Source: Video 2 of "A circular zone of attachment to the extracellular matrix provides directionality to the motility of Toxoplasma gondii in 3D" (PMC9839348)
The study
The authors embed Toxoplasma gondii tachyzoites, a single-celled parasite that moves without cilia or flagella, in three-dimensional extracellular matrix gels. They film the parasites live and ask what forces they exert on their surroundings as they move, and which parasite proteins are involved.

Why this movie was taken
It belongs to the first step of the work, a bead assay in Matrigel, and is a second example of that assay. Parasites express tdTomato (red); no mutation or drug treatment is stated for this movie. Dragon Green-labelled fluorescent microspheres (green) are embedded in the Matrigel as position markers for the matrix. Imaging was widefield epifluorescence with a 60x objective; stacks of 41 slices 1 µm apart were recorded about every 1.1 s, and this movie shows a single z plane, so objects can go in and out of focus. Single panel; the clock (h:min:s) runs from about 43 s to 63.5 s. Scale bar 5 µm.

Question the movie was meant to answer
Does a moving parasite exert a detectable force on the surrounding matrix, and if so, in what direction?

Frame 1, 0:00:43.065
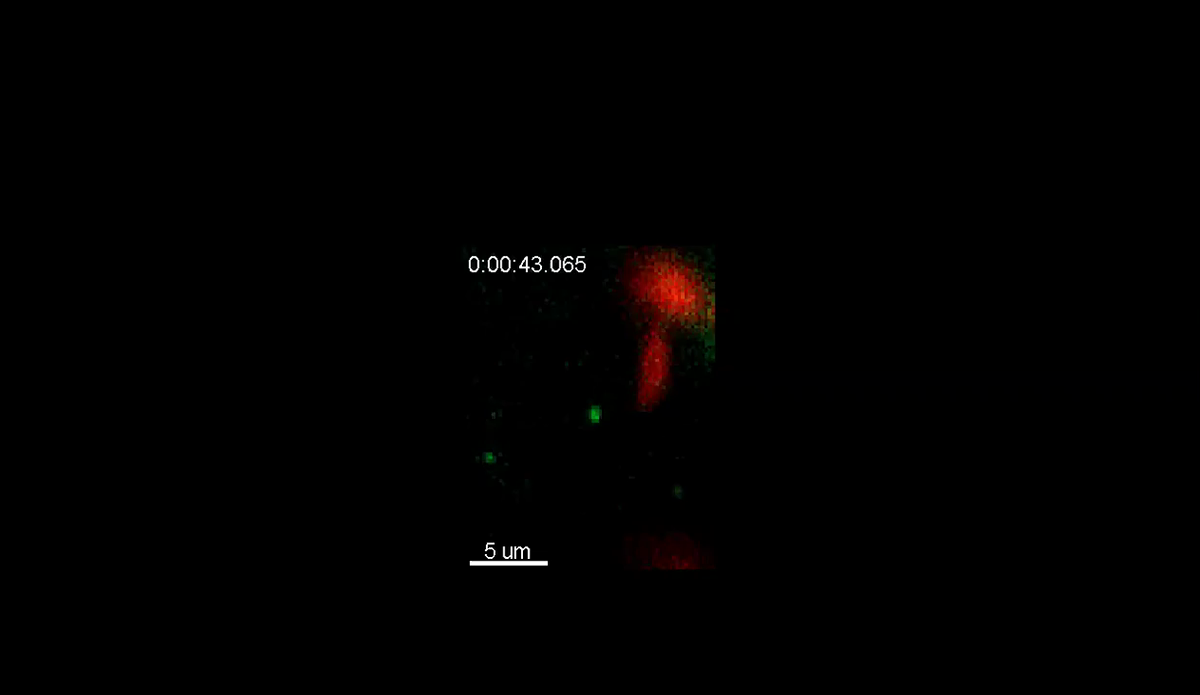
The tachyzoite is a crescent-shaped single cell that glides without cilia, flagella or large shape changes. From other work, its apical end secretes adhesins onto the surface, and myosin A, anchored in the inner membrane complex under the plasma membrane, drives short actin filaments rearward. Because actin is coupled to the adhesins, surface attachments should be pulled backward and the cell pushed forward, typically along a corkscrew path in 3D gels. Matrigel, a laminin- and collagen IV-rich mesh, is what it must grip and squeeze through. Beads held in that mesh report local deformation: a bead drawn toward the parasite means pulling, one driven away means pushing, and recoil means the gel is elastic.

Here one tdTomato-filled parasite lies lengthwise in the plane, about 5 µm long and 2 µm wide in the visible section. The broader, diffuse signal at one end is probably another parasite out of focus, as is the faint patch farther off. One bead sits about 3 µm to the side of the parasite's free end, close enough to sense a local force; a second, some 10 µm away, can serve as a distant reference, and a dim third lies beyond that end. A single frame cannot show which end is apical, or whether the cell is moving.

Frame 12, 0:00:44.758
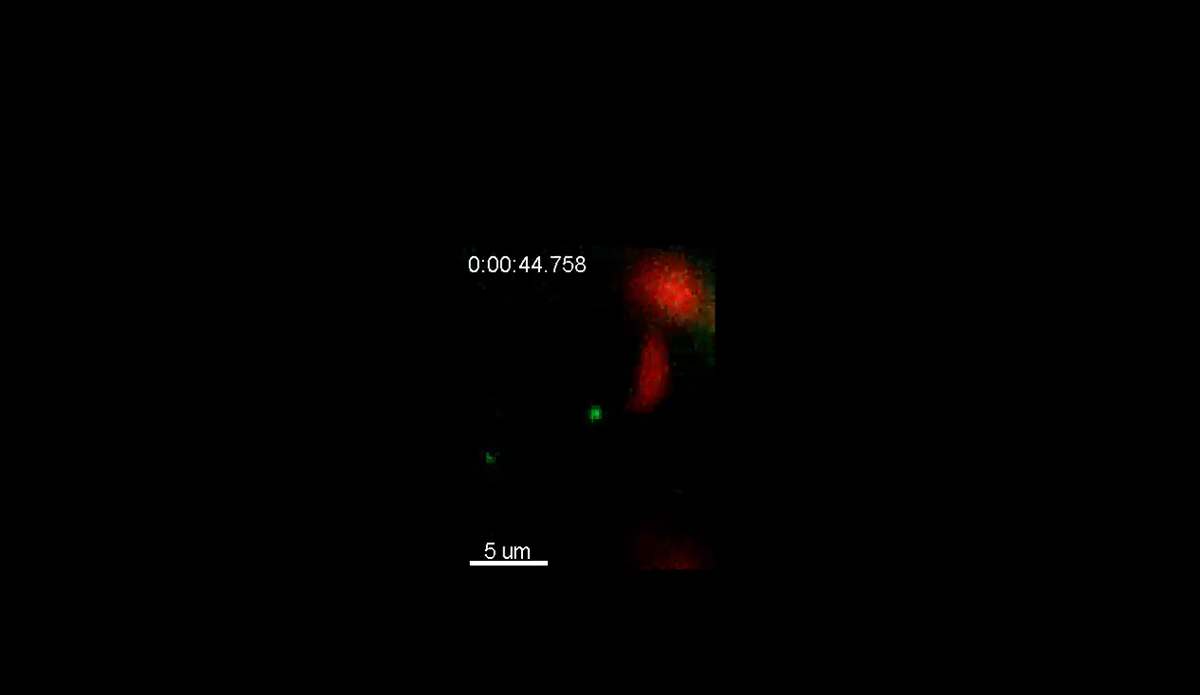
The parasite's free end is now turning toward the near bead, the first hint that the cell is moving and that this end may be the apical, leading one. Its tip, blunt before, has become a tapered point curving sideways by roughly 0.6 µm, mostly in the last second, leaving about 2 µm to the bead. The rest of the body has barely shifted, so this is not yet clear translation of the whole cell. A crescent-shaped cell starting a corkscrew turn would probably swing its tip this way, perhaps as new adhesions engage near the front. Equally, the curved end may be rotating or tilting into this z plane.

The near bead holds its position to within about a pixel, as does the distant one. The tip has therefore approached without measurably pushing the matrix ahead of it or pulling it in, so any force here is still too small or too local to register.

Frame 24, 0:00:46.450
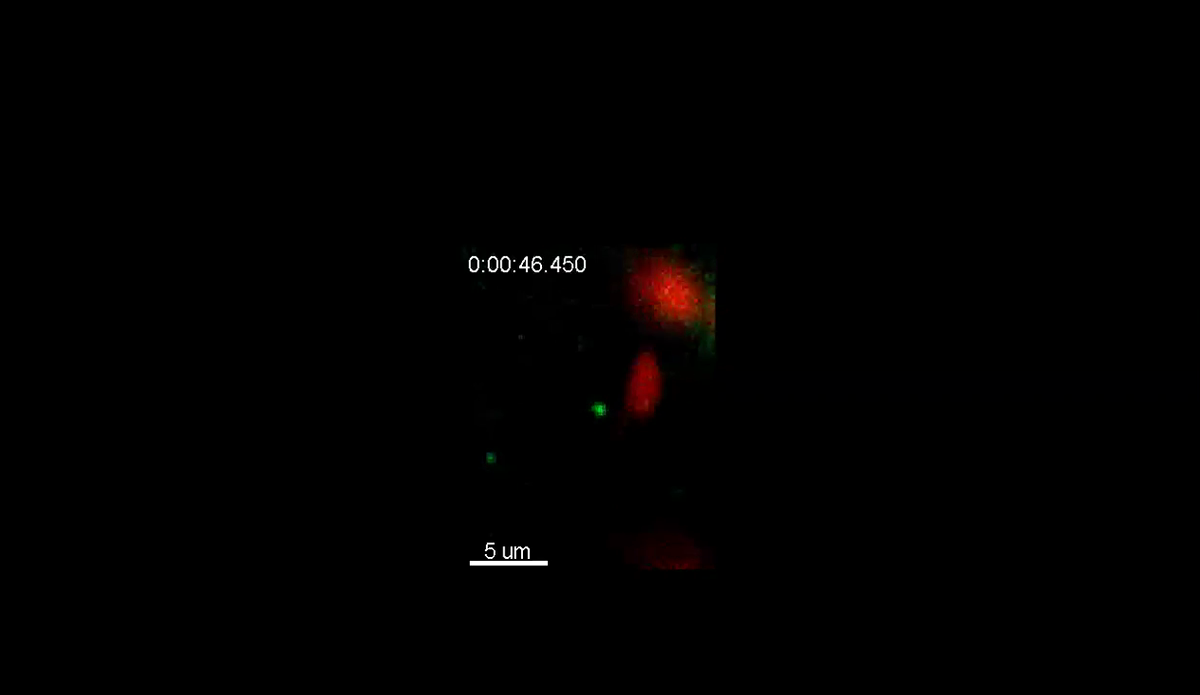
The parasite is now gliding forward, and it pulls the matrix toward itself instead of pushing it aside. Its body has moved about 1 µm in 1.7 s, the rear drawing away from its out-of-focus neighbour, which supports the curved free end as the leading, apical one. The near bead shifts about 0.4 µm toward the parasite and rearward, almost directly opposite to its advance, while the distant bead moves less than 0.1 µm, so this is local gel deformation and not stage drift. Visible parasite signal never reaches the bead, so the pull is probably transmitted through the fibres between them.

Most of the bead's shift, about 0.3 µm, comes in the first second, before most of the rear's advance. That order fits myosin A hauling matrix-bound adhesins backward as the gel takes up load, although the inward component suggests more than simple rearward drag. The tip has dimmed to a faint trace ahead of a shorter, broader body; it is probably leaving this plane, or narrowing at a tight spot in the gel.

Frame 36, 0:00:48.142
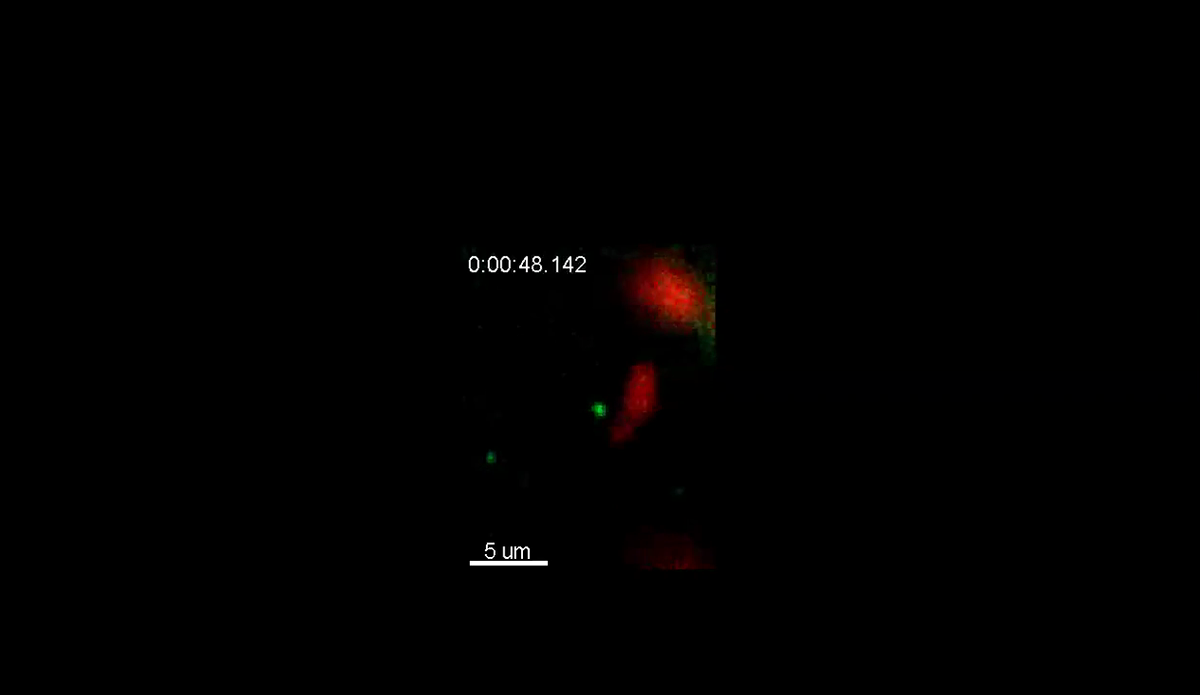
The parasite keeps gliding, threading its front past the near bead while its rear follows. The trailing end moves about 0.8 µm forward and a distinct front lobe fills in along the faint path of the tip, giving a bent cell nearly 6 µm long. The image at 47.296 s repeats the one before it, so the apparent stillness followed by a jump is no evidence of stepwise motion. The cell's earlier shortening was mostly the front lying out of focus, not real compression.

A narrower waist joins the lobe to the body, beside the bead. The cell may be squeezing through a tight ring of matrix or adhesions, as tachyzoites do through the junction during host-cell entry (PMC6893294); a twisting crescent partly out of plane could look similar.

The near bead neither moves aside nor recoils, although parasite signal now lies within about 1.5 µm. Its earlier displacement persists, so the gel is probably still held under load. The front has passed without detectable outward pushing, and this advance added no measurable pull on the bead.

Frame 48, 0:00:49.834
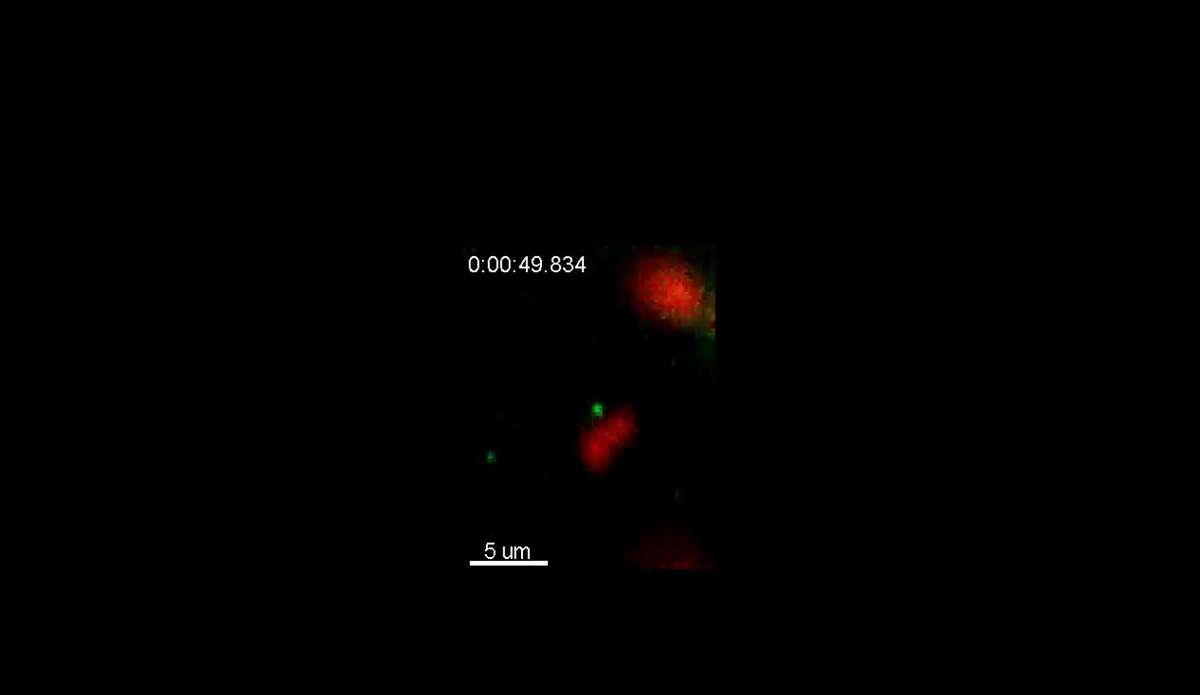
The parasite is now in fast gliding, its rear following the bent path of its front past the near bead. The trailing end covers nearly 3 µm in 1.7 s, about 1 µm in the first half and nearly 2 µm in the second, so the cell is accelerating from its slower start to near the top speed reported in Matrigel, about 2 µm/s (PMC3906025). The front swings into a new direction, as a crescent on a corkscrew path would.

At first the waist stays nearly in place while the front lobe grows and the rear lobe shrinks, as if the body were flowing through a fixed constriction. This strengthens the idea of a matrix or adhesion ring, but the bend then shifts forward with the cell, so twisting through the plane remains possible.

The near bead slips back only about 0.1 µm, away from where the body had been, and the distant bead is steady. That is close to the detection limit; it may be slight elastic recoil, and it leaves the bead still displaced rearward. Even with the cell edge under 1 µm away, the bead shows no clear outward push.

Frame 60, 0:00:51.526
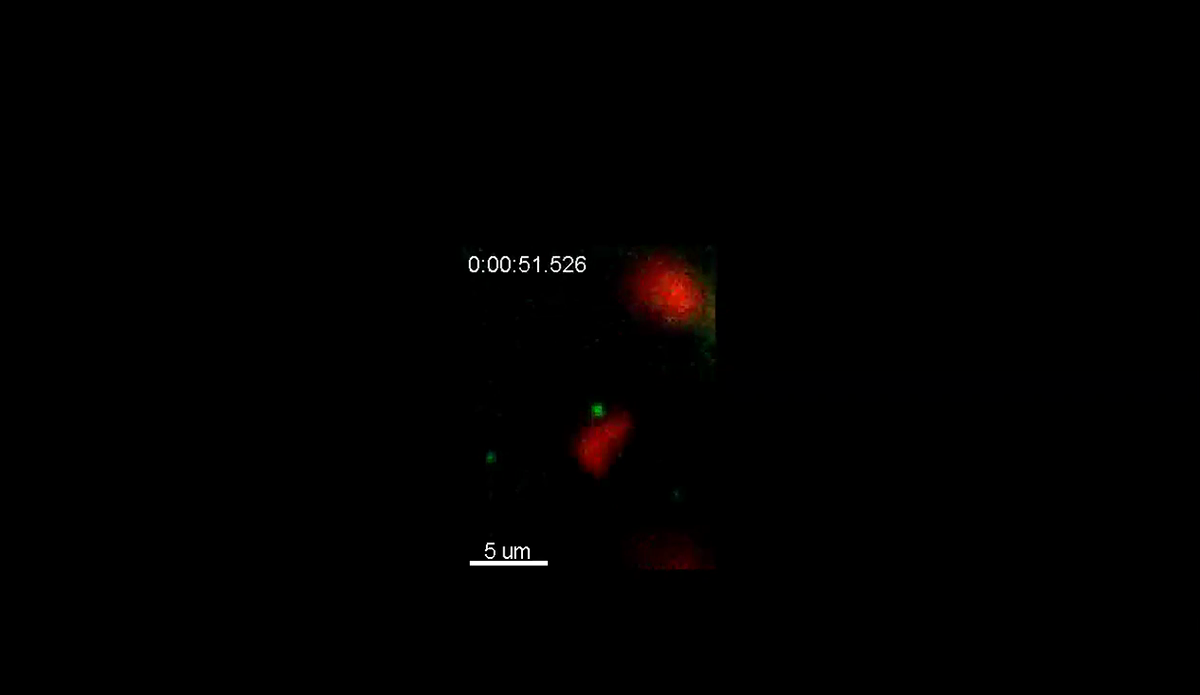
The parasite brakes sharply after its fast run, so its gliding is irregular. Its rear advances only about 0.3 µm in the first 0.8 s, against almost 2 µm over the same time just before. The image at 51.526 s repeats the one at 50.680 s, so the second half of this interval cannot show whether the cell stopped completely. Tachyzoite speed in Matrigel is known to fluctuate; here the slowing could mean that adhesions have let go, that the motor is briefly less engaged, or that the gel ahead resists. The movie cannot separate these.

The front half broadens by roughly 0.5 µm and the waist fills in, leaving a wedge with a narrow rear. With so little forward travel, this is more likely the crescent rolling or tilting through the plane than a body squeezing out of a fixed ring, which weakens the constriction idea without excluding it.

The near bead stays put beside the cell, showing neither renewed pull nor further recoil that can be measured. A slowed parasite adding no new local traction would look this way, though the gel may still hold residual strain.

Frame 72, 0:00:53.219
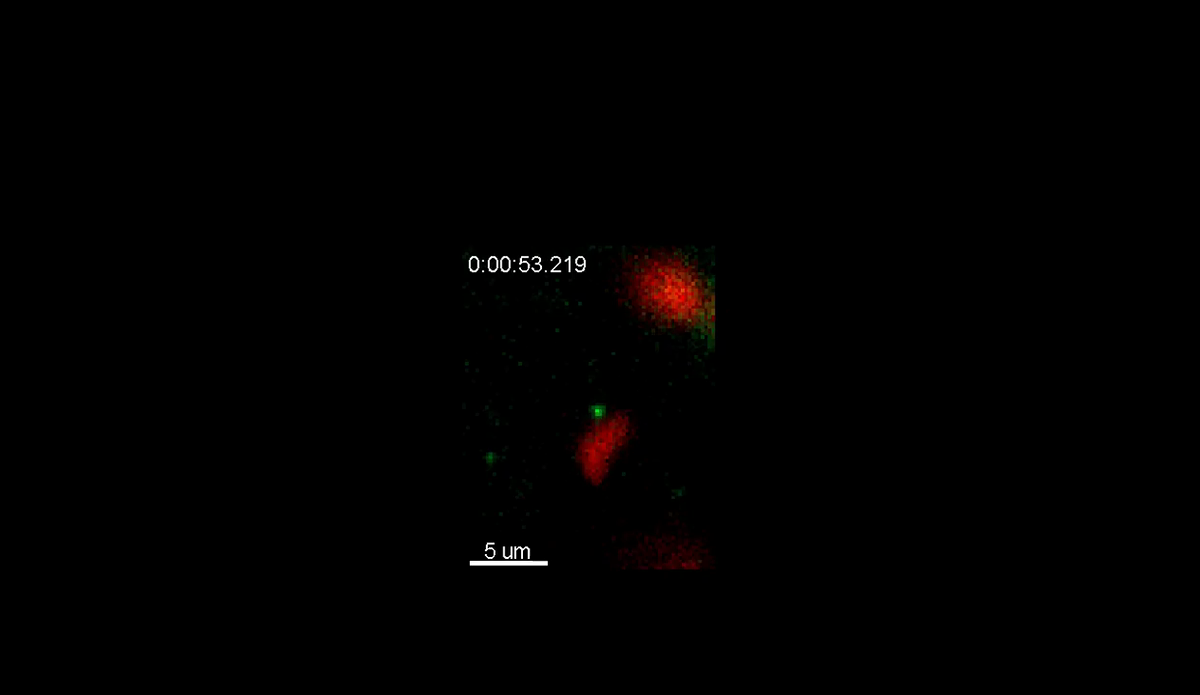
The parasite stays paused for about the first 0.8 s, then reorients its front while its rear stays almost in place. The leading end tapers and reaches about 0.4 µm further, while the flank on the side it had been heading toward draws in slightly, leaving a slimmer, gently bent cell. Without matching movement of the rear, this is probably the crescent rolling or swinging toward a new heading, not renewed gliding of the whole body. New apical adhesions engaging before the rear is released could look similar. The loss of the earlier breadth fits rolling better than squeezing through a fixed ring, although video compression may have exaggerated both the broadening and the slimming.

The near bead shifts by no more than about 0.1 µm, under a pixel, so neither fresh pull nor recoil is established. Any traction behind this turn is too weak, or too close to the apical end, to register there.

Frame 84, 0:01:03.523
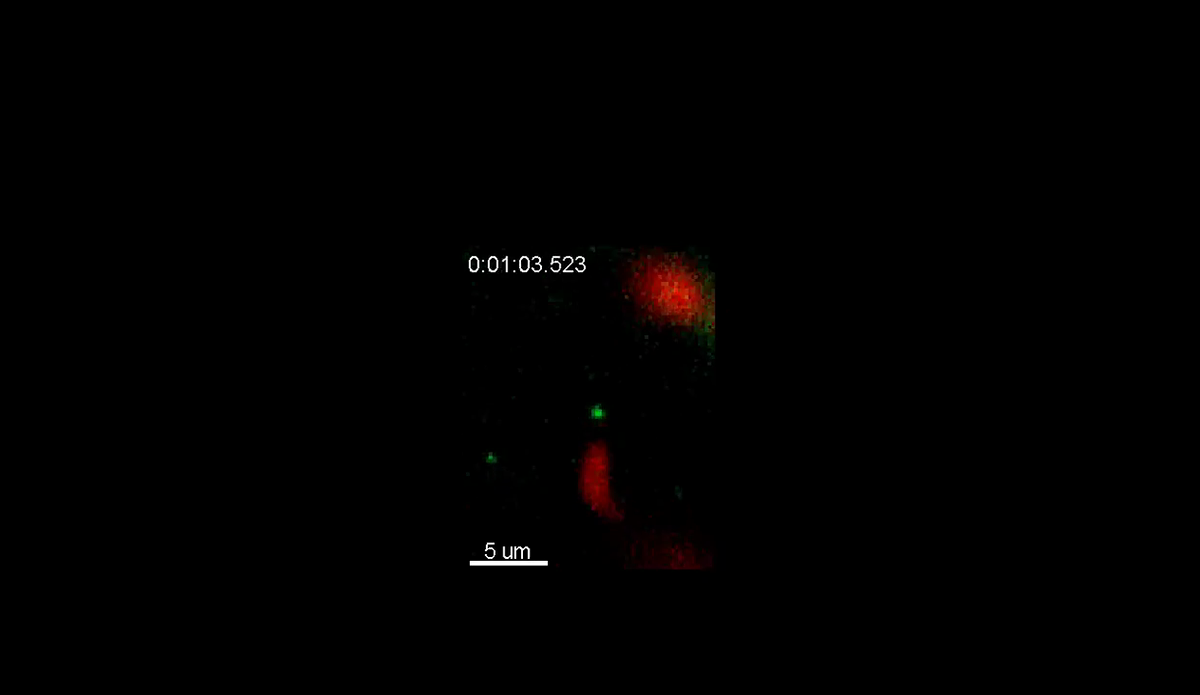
The parasite resumes gliding and follows a curving path away from the near bead. In the first 0.8 s, front and rear both advance roughly 0.7 µm, so the whole cell is moving; the front's earlier swing now looks like the start of this turn, not just rolling in place. The clock then jumps 9.5 s, across which the cell makes only about 1.5 µm of net progress. If that clock is right, it probably slowed or paused again, but the gap hides when.

The tapered front keeps bending in the same sense, while the rear comes to lie where the body's middle had been. That fits a crescent on a corkscrew track, with myosin A carrying the cell past matrix attachments laid down by its front. No distinct waist is visible.

The near bead moves only about 0.1 µm in this interval, although the rear is now nearly 2 µm beyond it. Adding up its small steps since the early pull, it has come back about halfway, so the gel has probably recoiled in part and kept some deformation. This return also points toward the departing parasite, so slight forward drag cannot be excluded. Overall, the movie's one abrupt bead movement is a pull toward the parasite and rearward, with no detectable outward push.

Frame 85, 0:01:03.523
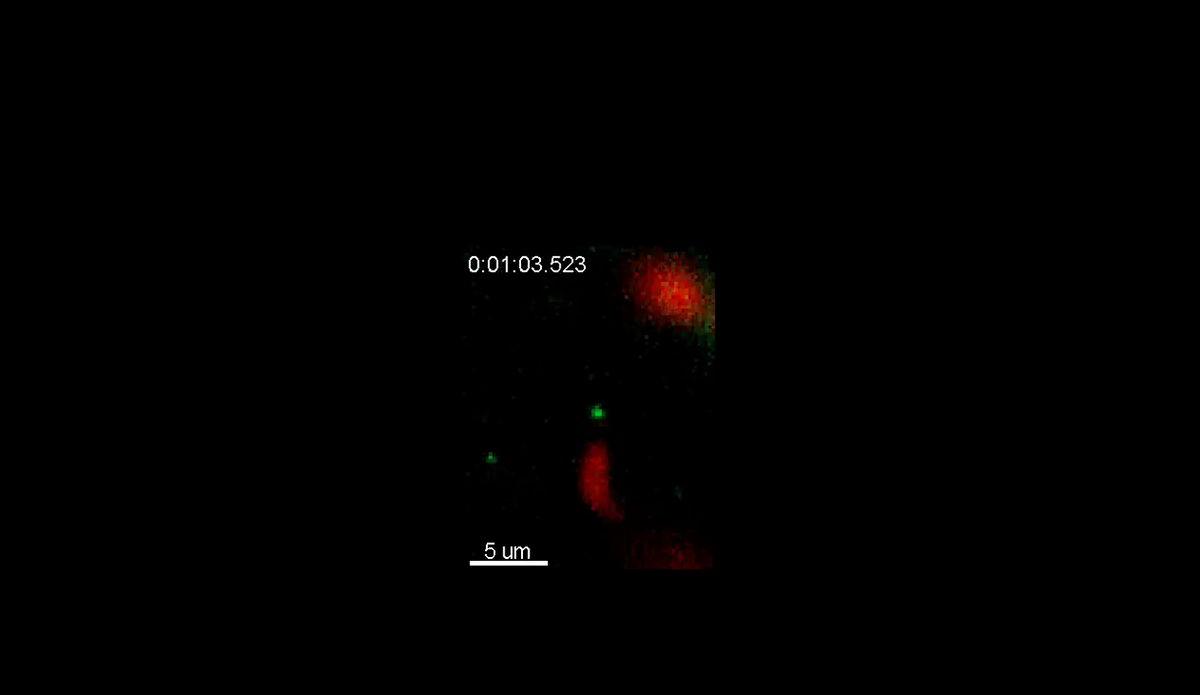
The parasite and its matrix cannot be followed any further here: the clock still reads 63.523 s, so this is the same moment held on screen, with no biological time passing. The cell's unchanged curve and position are therefore not evidence of another pause in gliding, and the near bead's stillness says nothing more about whether the gel recoils once the parasite has passed.

The evidence therefore ends with the parasite beyond the bead and its tapered front still bent into the turn. The case for an inward, rearward pull rests on one bead and one shift of about 0.5 µm, seen in a single plane. Force along the viewing axis, or closer to the cell surface than the bead, would go undetected, and the movie alone does not show which adhesins or motors produced the pull.

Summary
The tachyzoite keeps its crescent shape and is thought to glide by using myosin A to drive actin-coupled surface adhesins rearward. If those adhesins grip the Matrigel, the gel is pulled back and the cell goes forward. Here one parasite travels about 8 µm net over 20 s of clock time, at uneven speed. Its front curves toward the near bead by 44.8 s. By 46.5 s the whole cell has begun to advance and the bead has moved toward it and rearward. Between about 46.5 and 49.8 s the front threads past the bead, a waist appears beside it, and the rear accelerates into a run of nearly 3 µm in 1.7 s. The cell then nearly stops until about 53 s, turning its front, before gliding on and curving the other way by 63.5 s, after a 9.5 s gap in the record. The bead returns roughly halfway by the end, in steps too small to be certain of individually. The distant bead and the neighbouring, out-of-focus parasite stay nearly still. Two images are shown twice (46.450 and 50.680 s), so the stillness between repeats is not a pause; the one around 52 s is real.

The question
The movie answers this partly. The moving parasite probably does exert a force on the matrix, directed inward toward itself and rearward. Between 43.065 and 46.450 s the near bead shifts about 0.5 µm that way, against less than 0.1 µm for the distant bead, so stage drift cannot explain it. At 49.834 and 53.219 s the cell lies beside the bead without measurably pushing it outward, and by 63.523 s the bead has partly returned. A companion film of the same assay agrees: beads ahead of a moving parasite are drawn back toward it by more than half a micrometre, and the most displaced ones partly return. However, this movie has one bead moving about 0.5 µm in one plane. Axial force is invisible, no immobile-parasite control is shown, and displacement without gel stiffness gives no force magnitude. The bead's late return also points toward the departing cell, so recoil and weak forward drag cannot be separated.

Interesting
First, the parasite narrows at a waist beside the bead (48–50 s), and at first the body passes forward through it. This could be a ring of adhesions or a tight gel pore; twisting through the plane could mimic it. In a companion brightfield film a much sharper waist stays put for about 4 s while the body passes through, so real constrictions occur, but here the narrowing is shallower and soon moves on with the cell. Confidence is low to moderate. Full z-stacks with a membrane marker would show whether the waist stays fixed to the matrix.

Second, the front bends one way at 44.8 s and the opposite way at 63.5 s. A stiff crescent rolling about half a turn along a corkscrew path would do this; such paths in Matrigel are reported to be left-handed and irregular (PMC3906025). Confidence is moderate. Three-dimensional tracking with an apical marker could measure the roll and its handedness.

Third, the bead is pulled early, before most of the rear's advance, then returns slowly and only partly. The load may peak as the front engages, while the gel relaxes viscoelastically or stays remodelled. Confidence is low, given pixel-sized steps. Dense beads tracked in 3D, longer recording after passage, and parasites lacking myosin A or treated with cytochalasin D would test this.

